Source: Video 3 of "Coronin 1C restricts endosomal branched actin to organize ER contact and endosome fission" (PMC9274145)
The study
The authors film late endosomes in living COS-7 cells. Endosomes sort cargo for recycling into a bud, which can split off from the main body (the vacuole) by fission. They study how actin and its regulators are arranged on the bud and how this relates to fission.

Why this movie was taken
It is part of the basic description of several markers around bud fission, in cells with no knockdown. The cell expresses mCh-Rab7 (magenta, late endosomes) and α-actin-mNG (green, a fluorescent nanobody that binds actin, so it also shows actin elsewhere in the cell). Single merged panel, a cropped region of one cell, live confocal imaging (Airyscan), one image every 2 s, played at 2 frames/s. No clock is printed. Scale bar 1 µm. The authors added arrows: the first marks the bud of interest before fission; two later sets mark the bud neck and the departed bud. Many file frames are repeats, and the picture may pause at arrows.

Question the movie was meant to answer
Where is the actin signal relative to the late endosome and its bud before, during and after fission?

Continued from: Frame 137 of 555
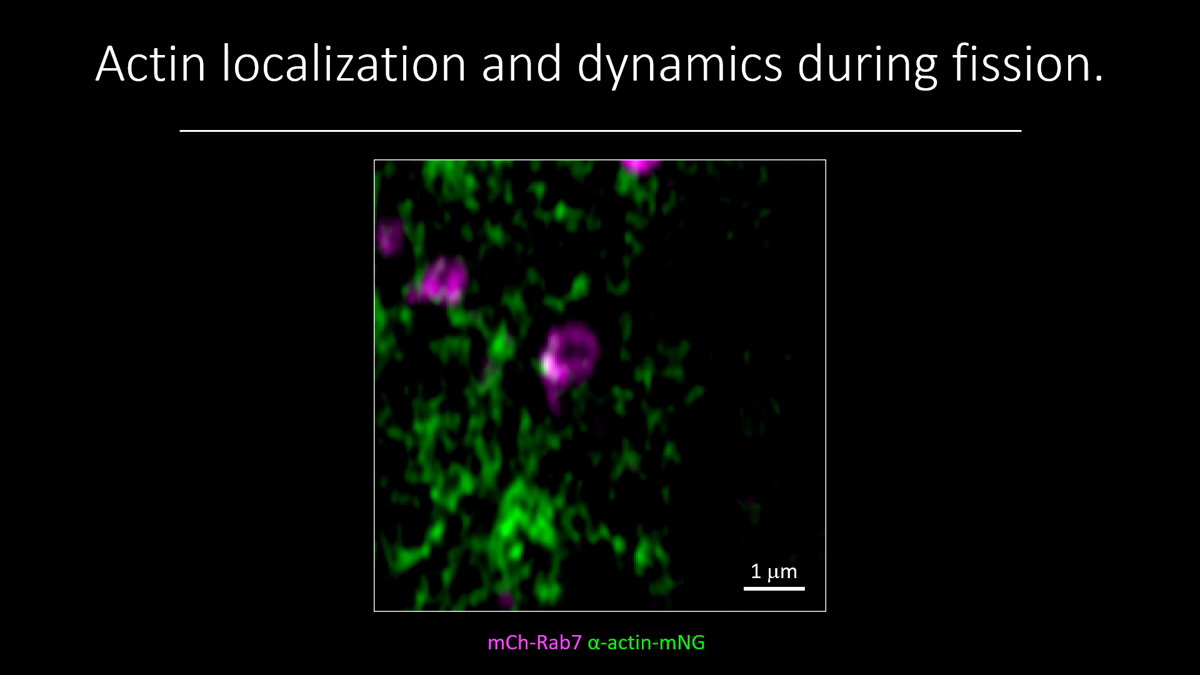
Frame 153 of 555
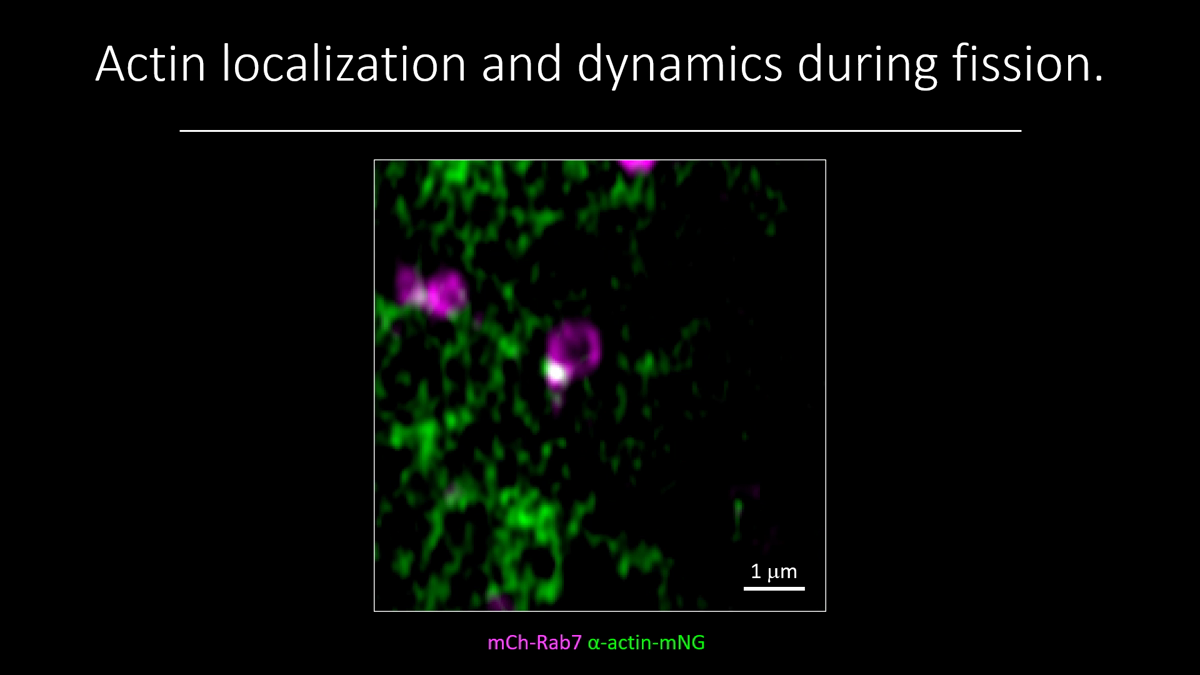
The large late endosome now concentrates actin where the bud meets the vacuole. The patch, previously on the flank beside the bud's base, has about doubled in signal within 2 s and fills a spot about 0.35 µm wide at the junction itself, where Rab7 is also strong. The surrounding meshwork hardly changes, so this gain is local and unlikely to be borrowed from it. Arp2/3 is probably building filaments faster at this domain, although a slight rotation of the vacuole could have carried the existing patch into line with the bud.

Beyond the patch, the bud is thinner and its Rab7 fainter, with a weak actin overlap partway along. That could be an early neck, but Rab7 still reaches its tip, so no fission is visible. The vacuole remains round around a clear lumen, its rim almost free of actin elsewhere.

The second endosome now abuts a smaller Rab7 compartment that has moved in, with actin again at their contact. Repeated actin at such contacts suggests more than chance overlap, but docking and fusion remain indistinguishable.

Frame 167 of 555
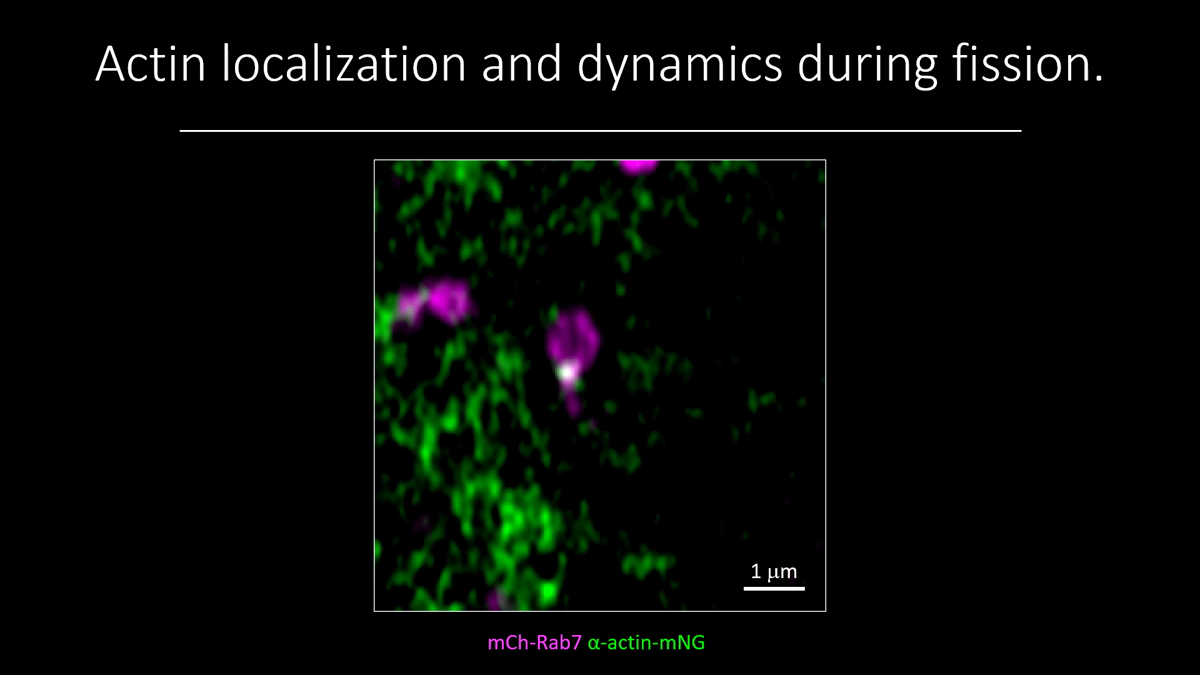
The large late endosome now holds its actin patch squarely between vacuole and bud, the clearest base-of-bud position so far. The vacuole has become teardrop-shaped, tapering into the patch, as a pliable membrane would under pull along the bud. Patch and bud shift sideways together by about 0.2–0.3 µm while the surrounding meshwork thins further, so this actin very probably belongs to the endosome and is being renewed there, most likely by Arp2/3.

Beyond the patch, Rab7 narrows and then widens into a small lobe, which would fit a neck forming just outside the actin-rich base. The weak actin overlap partway along the bud is gone, so my earlier early-neck reading gains no support from actin there. Dim Rab7 still links lobe and base, so no fission is visible; a faint Rab7 spot past the tip has no traceable origin.

The second endosome stays against its small neighbour, with weaker actin at their contact and more on the neighbour itself.

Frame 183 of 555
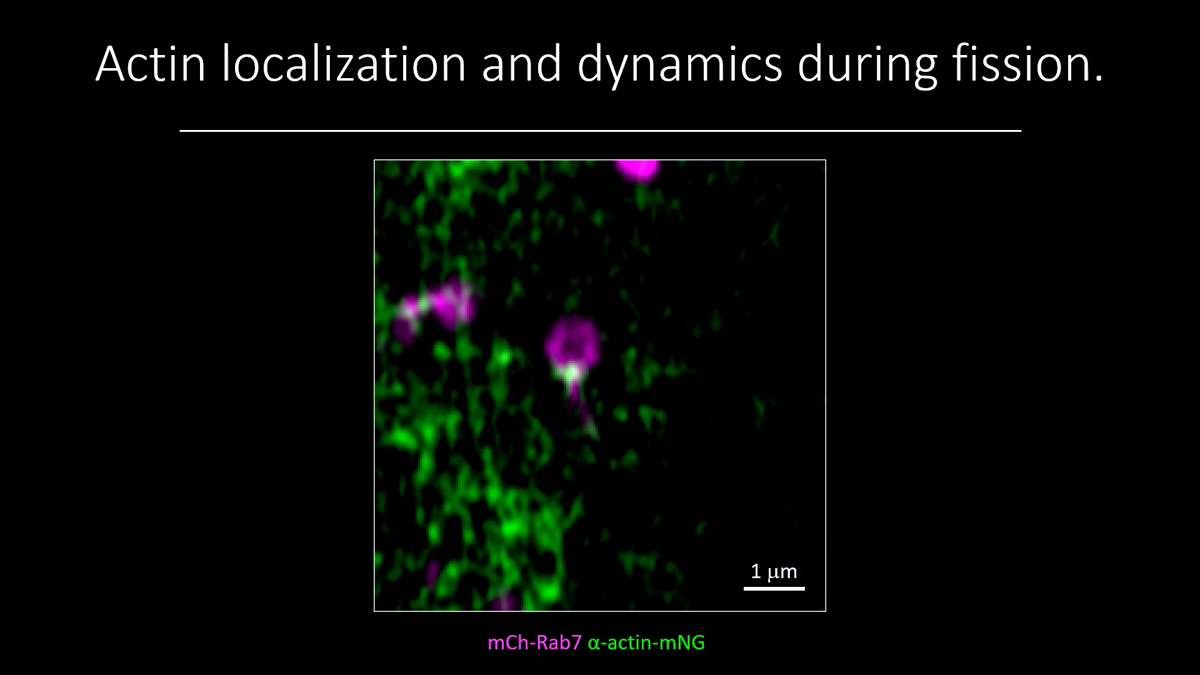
The large late endosome draws its bud out into a thin tubule, reaching about 0.9 µm beyond the actin patch, roughly where the faint Rab7 spot lay before. That spot was therefore probably the bud's own distal end, joined by membrane too thin or out of focus to show. The small lobe has gone, so the neck I placed just outside the actin-rich base is not supported. A motor pulling on the tip would fit this lengthening.

The actin patch stays at the bud's base but spreads into a shallow cap about 0.5 µm wide as the vacuole rounds up from its teardrop. Branched actin may be bracing the junction while the tubule extends. A weaker actin signal overlaps the tip, possibly a distal patch or only a meshwork filament. Faint Rab7 still links base and tip, so there is no fission.

The second endosome keeps its neighbour, with stronger actin at their contact and along the neighbour's rim.

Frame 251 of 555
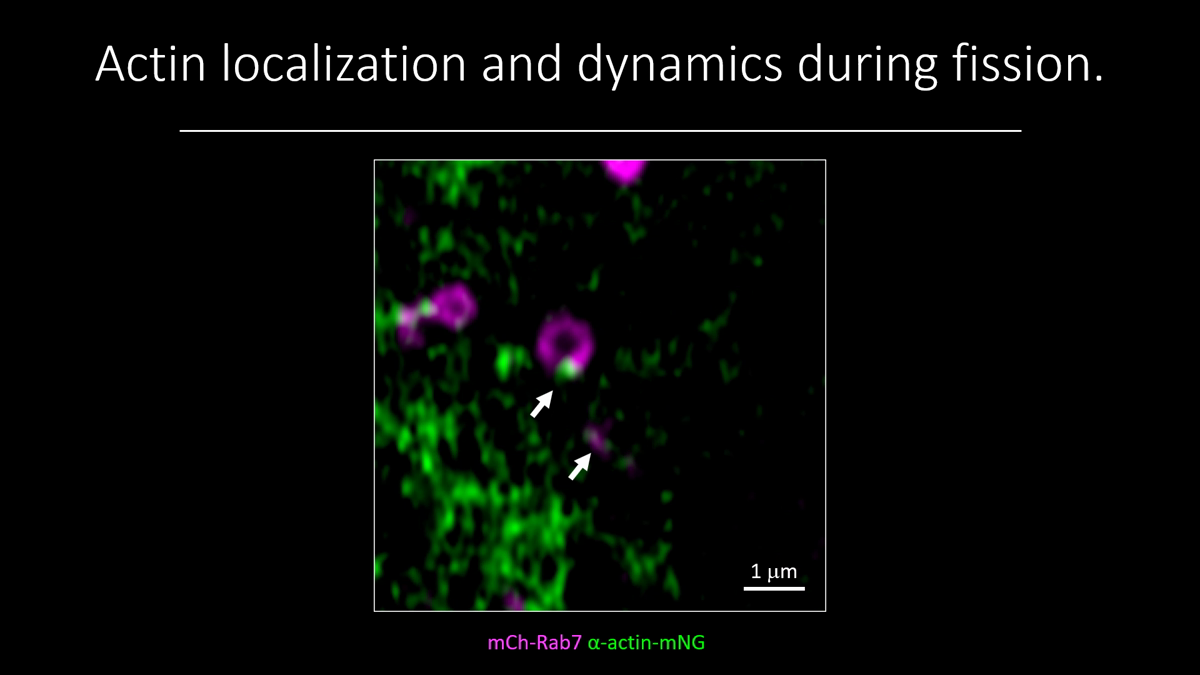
The large late endosome has very probably just released its bud by fission. The tubule that ran from the actin-rich base is gone, and a short Rab7 fragment, which the authors mark as the departed bud, lies about 1.1 µm beyond the vacuole with no Rab7 between them. The fragment sits almost exactly where the tubule's tip was 2 s earlier, so the far end has stayed in place while the stretch next to the actin has cleared. The vacuole has become rounder around a clear lumen, as expected once the pull is lost. A link too thin to detect is still possible, since earlier dim stretches filled in again.

Actin remains mostly on the vacuole, as a patch at the former bud base with roughly half its earlier signal, while a weak signal overlaps the released bud. The faint tip actin I thought might be meshwork may therefore have belonged to the bud. Either the base domain was divided by the cut, or the bud already carried its own actin; partial disassembly at the base would fit its work being done. What severed the membrane is not visible here: besides actin, other work implicates ER contacts recruited by coronin 1C at the bud (PMC10243584), and neither is labelled.

The second endosome keeps its neighbour, with actin still at their contact.

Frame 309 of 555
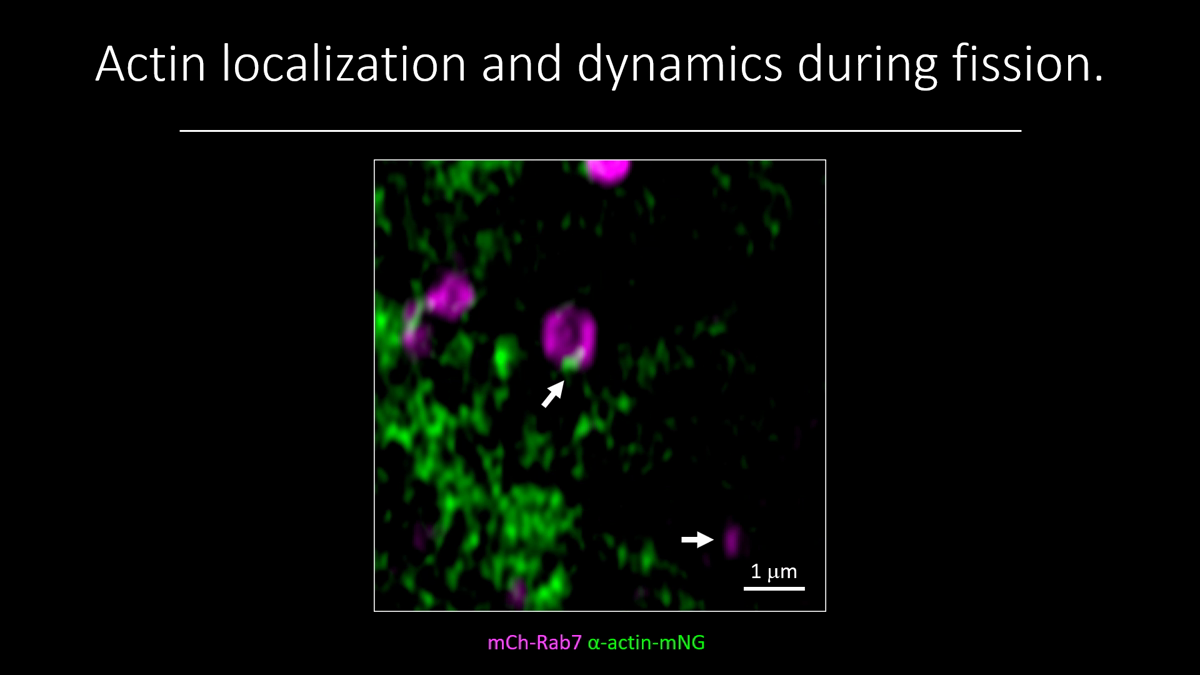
The released bud now appears to travel as an independent carrier, which makes the fission much more secure. The authors' arrow puts it about 4 µm from the vacuole, some 2.8 µm beyond its last position, while the vacuole has shifted only 0.1–0.2 µm, so a hidden link is very unlikely. The carrier has about the same size and Rab7 content as the fragment, which is gone from its previous place; that supports its identity, although a jump this long cannot be followed directly. A run away from the parent at about 1.4 µm/s would fit transport by a microtubule motor, though no microtubules are labelled. The carrier has become a compact Rab7 oval, as a severed tubule fragment might when it relaxes.

The carrier shows no clear actin, so the weak overlap seen just after the cut was either lost by disassembly or belonged to nearby filaments. The vacuole keeps a patch at the former bud base, now curved along the membrane. Actin there therefore outlasts this fission, probably because Arp2/3 stays behind: in a companion movie ARP3 remains on the vacuole side. WASH may be shared out, since in another companion movie FAM21 leaves along the departing bud while some stays on the vacuole.

The second endosome remains beside its neighbour, with actin now drawn out along the neighbour's rim.

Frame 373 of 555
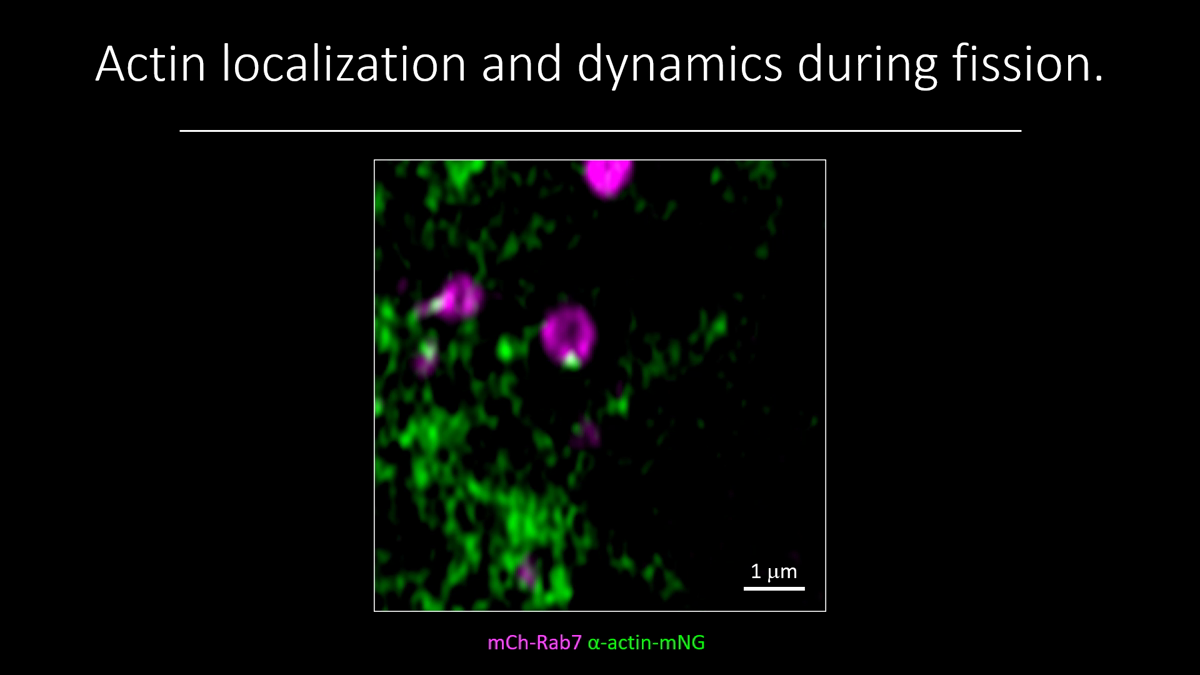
The large late endosome keeps its actin domain after losing the bud. The patch has gathered from a curved strip into a bright spot about 0.3 µm wide at the former bud base, with its total signal unchanged from the last image, while the vacuole stays rounded and nearly still. Continued Arp2/3 assembly there probably balances loss for now, so the drop at fission has not simply run on to complete dismantling. No new bud has formed there.

The released carrier is no longer at its last position and has probably moved out of the crop or focal plane. A faint Rab7 spot with a little actin beside it now lies about 1 µm from the vacuole, within about 0.2 µm of where the fragment sat just after the cut, but with only about half the fragment's Rab7. It may be another small vesicle passing the same place, perhaps on the same track; it also leaves some doubt that the distant oval was the departed bud and not a separate vesicle.

The second endosome now extends a Rab7 process about 0.5 µm long with strong actin at its base, and its neighbour sits apart with its own actin. The earlier shared actin strip has become two patches. This could be undocking or division of a joined bud, but no cut is visible.

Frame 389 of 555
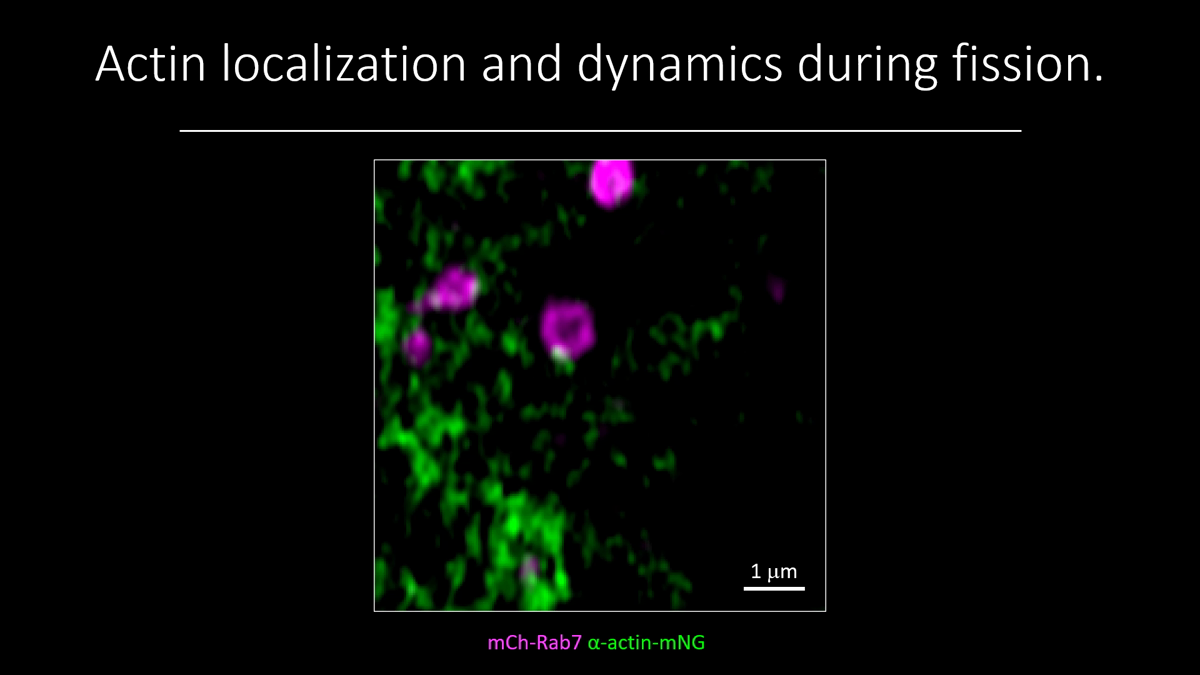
The large late endosome still maintains its actin domain without making a new bud. The patch stays bright on the same side but has slid about 0.2 µm along the rim, with a faint actin tail reaching into the cytoplasm. Ongoing filament turnover, or a slight rotation of the vacuole, would explain this. The vacuole's outline has become slightly angular, but no Rab7 process leaves the patch, so persistent actin alone does not mean a bud is imminent.

The second endosome's process now bends toward its neighbour, with faint Rab7 almost bridging the gap. Both shift the same way, the endosome by 0.1–0.2 µm and the neighbour by about 0.3 µm, so the gap between them narrows. This makes a thin connecting tubule or tether more plausible and weakens the undocking or division I suggested last time. The neighbour has lost most of its actin, while its partner carries a weaker patch at the process's base and another on the opposite side; disassembly and new assembly seem likely. No cut is visible.

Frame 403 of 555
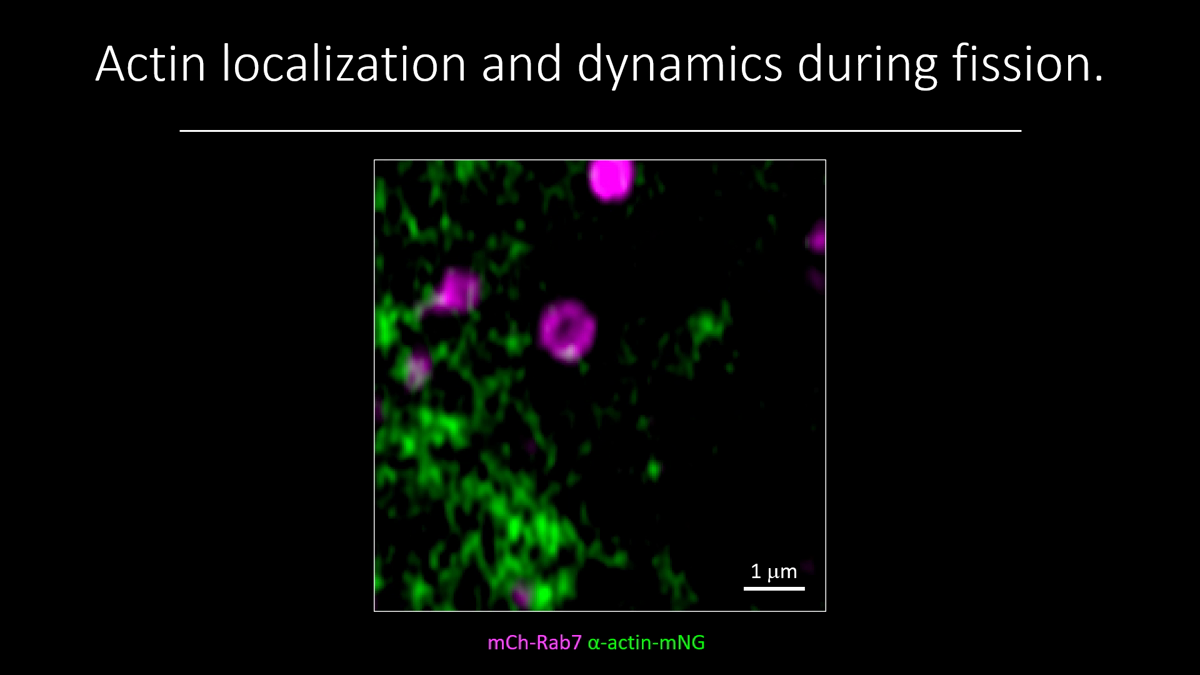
The second endosome and its neighbour are separating. The neighbour has moved about 0.4 µm away while the second endosome barely shifts, leaving a gap of roughly 0.7 µm with no visible Rab7. This weakens the connecting tubule I favoured last time: either a very thin link has been cut or a contact has let go, and no cut is visible. The second endosome keeps its process, now thinner, with actin overlapping faint Rab7 along its length and not just at its base. Filaments may be assembling on the tubule, or a meshwork filament may lie alongside it. The neighbour has regained strong actin, so the earlier loss was probably part of rapid turnover.

The large late endosome has rounded up again, so its angular outline was a passing deformation. Its actin patch has slid back along the rim by 0.1–0.2 µm, to about where it lay two images ago, and has lost its tail. The domain therefore seems to wobble around one site, as a slightly rocking vacuole would make it do. The patch has also dropped to little more than a third of its last signal while the meshwork has not dimmed, so filaments are being lost at this site faster than they are replaced. Still no new bud forms.

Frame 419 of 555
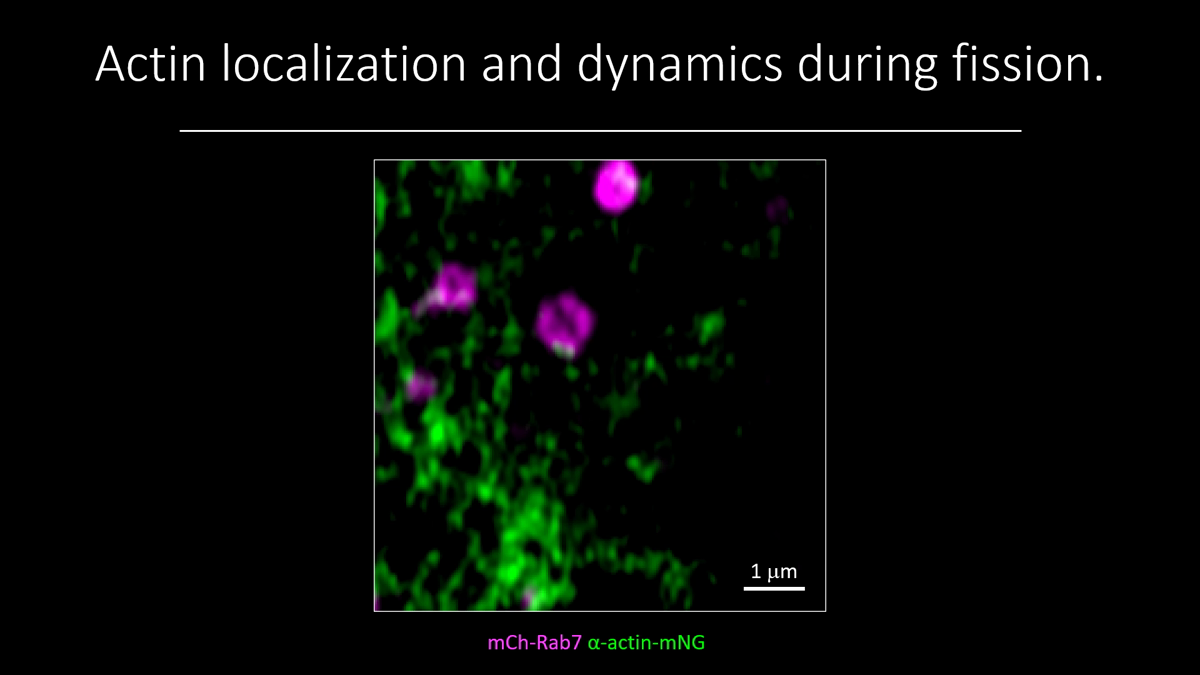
The second endosome keeps actin along its side process, which makes a passing meshwork filament less likely. The process is still about 0.5 µm long and leaves the same site, and Rab7 and actin overlap from its base nearly to its tip while the surrounding meshwork has rearranged. Filaments are probably being renewed on this tubule, unlike the large endosome's bud, where actin stayed mostly at the base. The neighbour has moved a further 0.3 µm or so away and lost much of its actin again, and no Rab7 bridges the gap. The two are now clearly separate, though whether a link was cut remains unknown.

The large late endosome barely moves and turns angular again, with its actin widened into a short strip on the cytoplasmic edge of the Rab7 rim. This fits filaments growing outward from a lasting domain, still without a new bud.

The strongly Rab7-positive endosome coming further into the imaged area now shows actin overlap on one side, so such endosomes may carry patches too.

